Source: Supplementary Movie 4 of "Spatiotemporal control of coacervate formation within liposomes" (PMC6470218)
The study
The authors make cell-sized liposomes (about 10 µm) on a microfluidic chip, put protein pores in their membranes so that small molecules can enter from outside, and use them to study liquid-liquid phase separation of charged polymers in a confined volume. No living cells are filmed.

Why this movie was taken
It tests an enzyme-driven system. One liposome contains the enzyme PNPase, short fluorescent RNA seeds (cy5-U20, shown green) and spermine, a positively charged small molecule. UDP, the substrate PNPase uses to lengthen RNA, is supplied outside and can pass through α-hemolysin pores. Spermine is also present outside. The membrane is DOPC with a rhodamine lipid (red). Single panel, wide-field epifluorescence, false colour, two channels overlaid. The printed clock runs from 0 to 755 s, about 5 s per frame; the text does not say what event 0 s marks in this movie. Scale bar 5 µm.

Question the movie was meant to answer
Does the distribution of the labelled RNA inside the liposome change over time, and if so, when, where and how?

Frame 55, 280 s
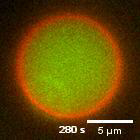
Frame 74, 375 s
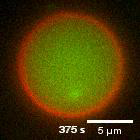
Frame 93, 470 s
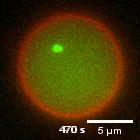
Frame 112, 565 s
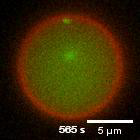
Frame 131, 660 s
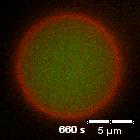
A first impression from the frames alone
Two mobile droplets seem to coexist far longer than free collision would allow. Seen: a large and a small cy5-rich body share the outline repeatedly between 265 and 630 s (270, 325, 330, 535, 615, 625 s), and bodies often shift by about 2 µm or more in 5 s, as between 470 and 475 s. Established: two freely diffusing spheres in water meet at a rate close to 4π(D1+D2)(R1+R2)/V, which depends little on their size. Inference: for a sphere of about 10 µm this gives a meeting time of roughly 50 s, or less for unequal sizes, several times shorter than the roughly 365 s over which pairs recur. So either contacts do not lead to fusion (a charged surface, a PNPase coat or a partly gelled droplet), or the small droplet is repeatedly replaced by newly condensed RNA after each merger. The second option would mean that synthesis is continuing. Identity cannot be tracked at 5 s per frame, and a more viscous lumen or wall drag would lengthen the estimate.

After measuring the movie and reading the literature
Two droplets linger, then apparently merge: ordinary slow coarsening
In this one liposome two RNA-rich droplets coexist for about six minutes, then meet and only one is seen afterwards; the wait is long but not clearly beyond what slow random motion in a glycerol- and sugar-thickened lumen would give.

The question is whether two RNA droplets stay apart for too long in one liposome, which would mean that touching droplets do not fuse or that new ones keep forming. Contacts cannot be counted at 5 s per frame in one plane, so any cause here is inferred, from one liposome.

The pair is real. From 265 to 630 s two bodies are seen together in about 30 of 73 frames. The small one is similarly sharp near the middle and the rim of the outline, so it is probably in the lumen.

The first reader missed the ending. Three bodies are present at 195-200 s and at most two from about 265 s. At 630 s the spots are 1.5 µm apart, and in 25 of 25 later frames at most one body is seen inside. That looks like coalescence, though fusion itself is not seen. A hidden second droplet is unlikely by simulation, but the same model also finds an earlier 14-frame gap rare, so this is support and not proof.

The timing argument assumed water, where simulated pairs meet after 46-57 s on average. Measured motion of the small and late single droplets is slower: their diffusion values give mean waits of 105-161 s, with 3-11% of pairs outlasting 365 s. The Methods explain part of the slowing: the lumen holds 15.6% glycerol and 100 mM sucrose, nearly twice as viscous as water by standard data. Against me, the large body's own displacements suggest faster diffusion, and then only 0.3-2.6% would outlast 365 s. I suspect identity swaps but cannot show them.

Movie 1, with no PNPase or RNA, also has a pair that stays apart from at least 244 to 492 s and is one at 500 s. A PNPase coat is therefore not needed for long coexistence.

The source paper shows the same thing: Fig. 3b has this liposome with two droplets at +530 s and one at +675 s, and Fig. 3c (n=11) shows the mean count falling from about 4 to about 1.5 with wide spread. After more than two hours, 6 of 7 spot-bearing liposomes in Supplementary Fig. 7 show one spot and one shows two, the larger perhaps outside. That argues against a strong barrier, while a modest one remains possible. Slow fusion to one droplet in vesicles is also reported in PMC7187140. I judge this ordinary coarsening at the slow end, of low interest.

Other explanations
1. Partial barrier to fusion (charge, PNPase coat, gel-like surface): about 14%. For: long wait; close projection at 570 s then apart at 580 s; both movies run slow; in Supp. Fig. 7 one of 7 liposomes with a spot shows two after more than 2 h, though the larger straddles the rim and may be outside. Against: projection does not show contact; one body only after 630 s; the other 6 of 7 show one spot; the paper shows fusion within seconds for pLL/ATP. A PNPase coat specifically is not needed for Movie 1.
2. Small droplet repeatedly replaced: about 8%. For: lumen signal still falls; the gap at frames 76-89 would allow a loss and a new start. Against: small-body signal stays in one range; no second body in 25 of 25 frames after 630 s.
3. One body outside: about 3%. Against: sharp near mid-outline and within the outline. External spots do exist (frames 5, 7, 140, 145).
4. Noise or display: below 1%.

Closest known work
Nearest, opened: PMC6470218 (source): same liposome, coexistence and single end state shown; n=11 counts plotted. Left as new: only the comparison of the wait with a simulated meeting time, which gives no clear anomaly.
PMC7187140 (opened, passages): polylysine/ATP droplets in lipid vesicles fuse to one over tens of minutes; same kind of slow coarsening, other chemistry.
PMC11053090 (opened, passages): surface charge matters for coalescence and peptide/polyU condensates can be gel-like at low salt; not polyU/spermine, not in vesicles.
Abstract only: PMC11788481 (simulated arrest of fusion), PMC8613291 (chromatin slows nucleolar coalescence).

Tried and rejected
Automatic counting misses defocused rings, so counts are by eye on flattened frames. Signal conservation at merger: late single body 2.0-4.0 against 0.9-1.7 for the large body in frames 93-107, relative to lumen, but the lumen dims from about 126 to 70 in that time, so most of the rise comes from the normalisation; not used as evidence. Identity tracking: unsafe at 5 s. Visibility-gap test: supports one droplet after 630 s but also rates the earlier 14-frame gap as rare, so its p values are not taken literally. Movie 1 late droplet moves little (4 s MSD 0.48 µm²); not used for viscosity.

